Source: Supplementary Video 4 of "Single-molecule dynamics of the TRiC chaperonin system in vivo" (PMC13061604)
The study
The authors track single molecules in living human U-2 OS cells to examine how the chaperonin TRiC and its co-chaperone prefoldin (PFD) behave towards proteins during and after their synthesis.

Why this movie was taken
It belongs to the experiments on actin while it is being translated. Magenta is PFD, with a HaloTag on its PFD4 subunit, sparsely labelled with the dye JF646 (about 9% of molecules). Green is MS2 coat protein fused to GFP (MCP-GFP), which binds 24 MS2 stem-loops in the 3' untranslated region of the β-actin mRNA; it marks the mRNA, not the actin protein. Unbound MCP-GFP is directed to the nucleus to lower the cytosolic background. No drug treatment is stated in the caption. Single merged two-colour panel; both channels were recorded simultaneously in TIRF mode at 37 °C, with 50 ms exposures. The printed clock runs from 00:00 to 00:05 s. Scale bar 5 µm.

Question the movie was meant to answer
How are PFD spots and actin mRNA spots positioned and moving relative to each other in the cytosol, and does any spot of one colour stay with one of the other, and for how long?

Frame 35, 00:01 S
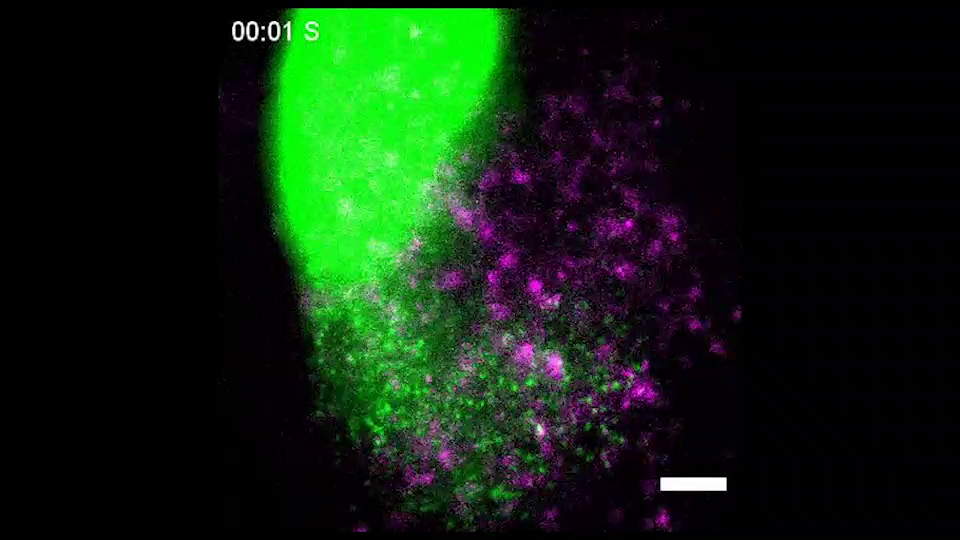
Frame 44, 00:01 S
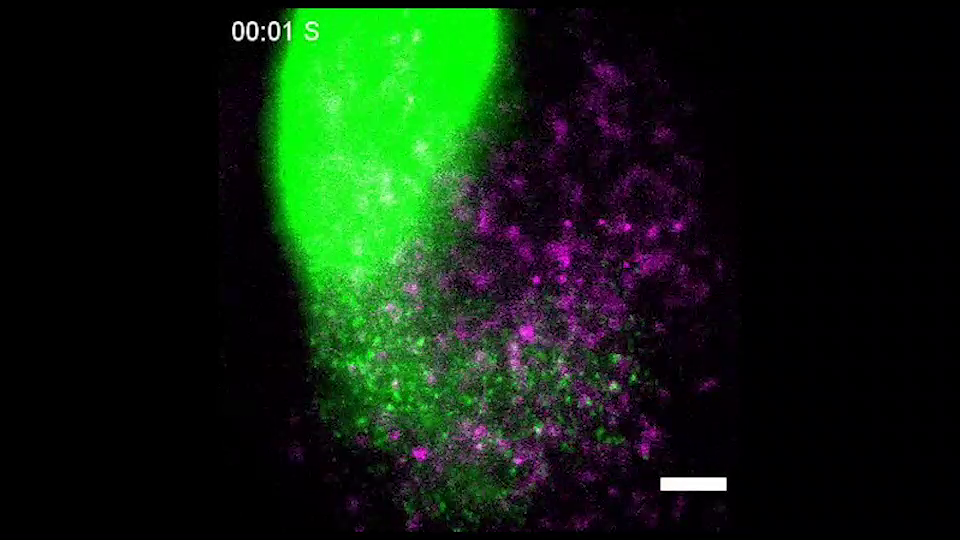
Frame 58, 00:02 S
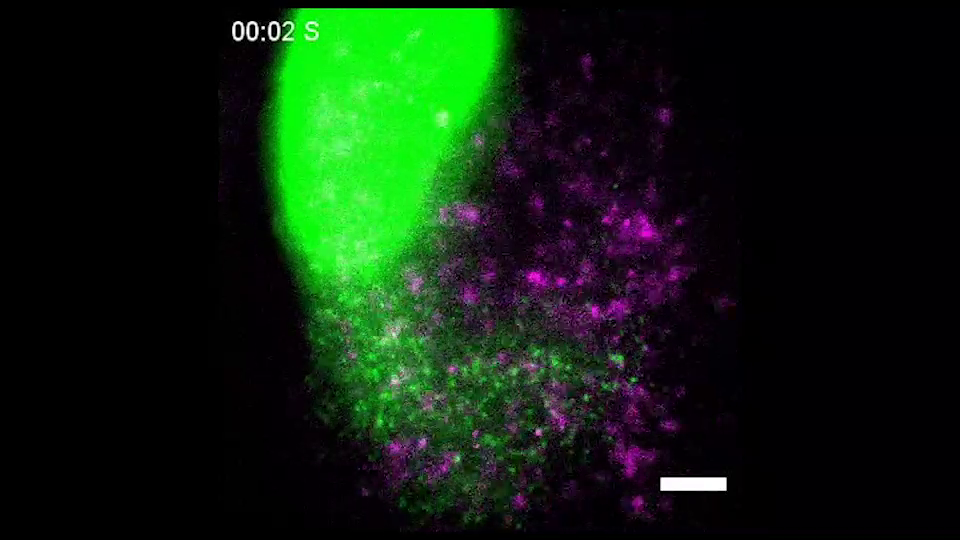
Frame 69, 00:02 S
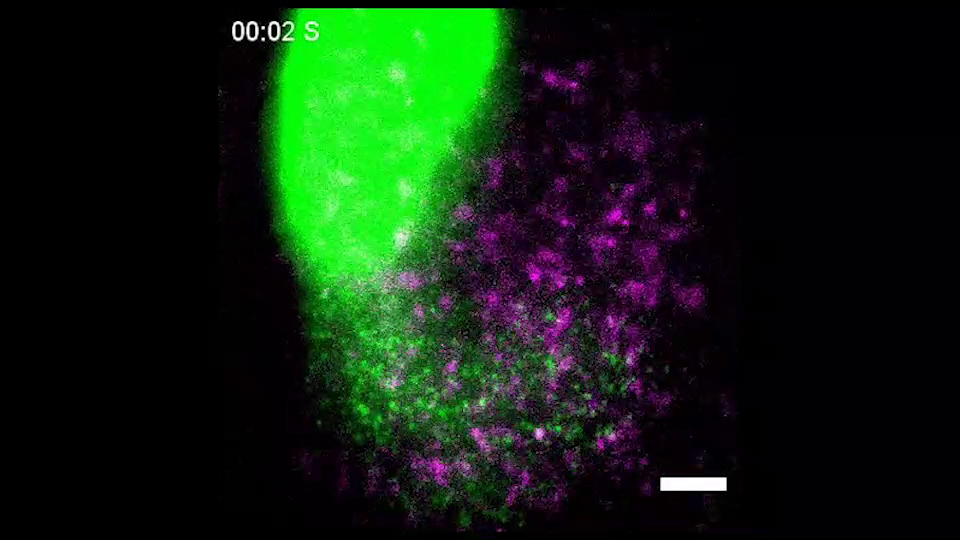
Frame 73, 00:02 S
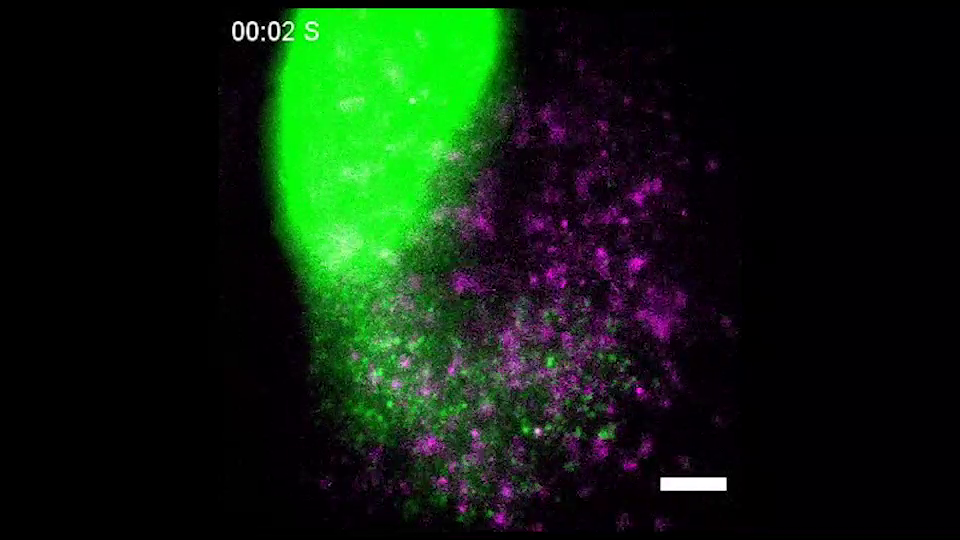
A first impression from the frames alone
A PFD spot stays almost motionless for seconds where no actin mRNA is seen. Frames: a compact PFD spot recurs at nearly the same place in most sampled frames from about 29 to 126. The notes trace it even earlier. A partner is traceable to about frame 79. It outlasts every visible PFD stop on actin mRNA and shows less wander than the best PFD-mRNA pair. Known: PFD serves tubulin and other clients, and free PFD should cross such an area within one exposure. Inference: it may be held on a nearly immobile partner, such as ribosomes on ER or cytoskeleton, unlabelled actin mRNA, a folding intermediate or an aggregate. The notes do not weigh a non-biological source: dye or tagged protein stuck to the glass would also be this still. This class should be resolved before stop durations are read as chaperone work.

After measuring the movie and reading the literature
Long-lived PFD spot drifts slowly, not stuck
One chaperone-helper (prefoldin) spot away from most of the actin mRNAs lasts the whole 5 seconds, but it is not motionless: it wanders about as slowly as an mRNA does, is not stuck to the glass, and may for about a second carry a faint actin-mRNA signal; what holds it was not tested.

What cannot be tested comes first: no puromycin, fixed, untagged or ribosome-labelled version of this cell is available, so what holds the spot is inferred. The claim rests on one spot in one cell.

No coordinates were given; the compact spot at (629,221) fits best (my choice). Its persistence is real: after removing duplicated frames it is followed in 101 of 101 exposures, 5 s, and none of five spatial shuffles produces such a spot.

It is not almost motionless. With drift below 0.01 um it wanders over about 0.6 x 0.5 um, reaching 0.19 um2 mean square displacement at 2 s. Glass-stuck dye should not. At 1 s it measures 0.125 um2; none of 16 persistent spots here falls below 0.025, whereas 9 of 286 in five other movies do. So the method sees still spots, and stuck dye may explain those, but not this one.

Its speed resembles mRNA. The paper's untreated actin mRNA reaches about 0.2 um2 at 2 s (ED Fig. 4b). The match is not specific: nine PFD spots here span 0.07-0.50, only five mRNA tracks last 2 s (median 0.12), and truncated-actin mRNAs in ED Fig. 5a move faster.

'No actin mRNA' is doubtful rather than wrong. For about 1.2 s (file frames about 57-85) faint green is stronger on the spot than on all 651 displaced paths, even when each picks its best window (23.2 against 18.5), and follows it better than any of them. But only 12 of 24 frames exceed channel leak, the longest run is six frames against the paper's ten, and leak alone gives other PFD spots some position matching. I put a real mRNA at even odds.

In the PFD-ribosome movie, 56 of 86 persistent PFD spots sit on a persistent ribosome spot, and ribosome signal there is two to four times that at transient PFD of equal brightness. This is one cell, with crosstalk not excluded, but it favours polysomes as carriers of slow PFD.

The spot is also not exceptional: another, in mRNA-rich cytosol, is tracked 100 of 101 frames and moves less, and 5 of 5 other movies hold long-lived spots.

The paper reports a 6 s class of PFD-actin contacts (24%; ED Fig. 5d) and mostly stationary off-state TRiC (ED Fig. 8h), but does not score PFD without a labelled partner. What remains new is small: one slow PFD spot with a dim, intermittent or missing partner.

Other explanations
Shares of the carrier: polysome 55% (actin or other client mRNA, ER-bound or free; motion cannot separate them). Aggregate or vesicle carrying several PFDs 20%: no single bleaching step in A is for it, normal spot width against; not excluded. Off-state retention near a client, the paper's idea, 15%: fits slow motion and intermittent green; not separable. Serial landing of different molecules 7%: continuous track and 0 of 5 shuffles against; brief handover not excluded. Dye or protein stuck to glass 3% for A: 0 of 16 persistent spots measured in this movie have MSD below 0.025 um2 at 1 s, and A has 0.125. That test does find still spots elsewhere: 9 of 286 in the five other movies (2/83, 4/31, 0/64, 1/88, 2/20). Off cell, 0 spots in 250 um2 here at the cut giving 35 in 1157 um2 inside (7.6 expected at equal density), though 3 appear at a weaker cut; 0-3 off-cell spots in each other movie.

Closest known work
PMC13061604 (opened), the nearest: same movie; PFD contacts of about 6 s, stationary off-state TRiC, mRNA MSD. Left as new: only that one slow PFD spot lasting at least 5 s has no clear, continuous labelled partner. PMC11725819 (opened, passages): Trigger factor-Halo in E. coli is mostly near-immobile because ribosome-bound; same logic, different chaperone and organism. PMC3774629 (opened, passages): dyes on glass give immobile TIRF tracks; the artefact rival, other dyes. Prefoldin tracking search found only the source paper; results of checks were not opened.

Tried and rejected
Duplicate frames: removed. Drift <0.01 um. Common motion of A and C: none (0.04, -0.02). Chance superposition: rejected. Channel leak: 2,647 other PFD peaks, 97.5th percentile 17-21; explains A's green for most of the movie and half the frames of u44-67. Single-frame green test therefore came out weak; the 24-frame and position tests came out for. First position null failed (undefined values) and was rerun. Dwell by mRNA density: inconclusive, A falls in the middle third, and only 0 of 657 links in the poorest third last 20 frames, which gives no support to a stable class in truly mRNA-poor cytosol. Bleaching steps: too noisy.

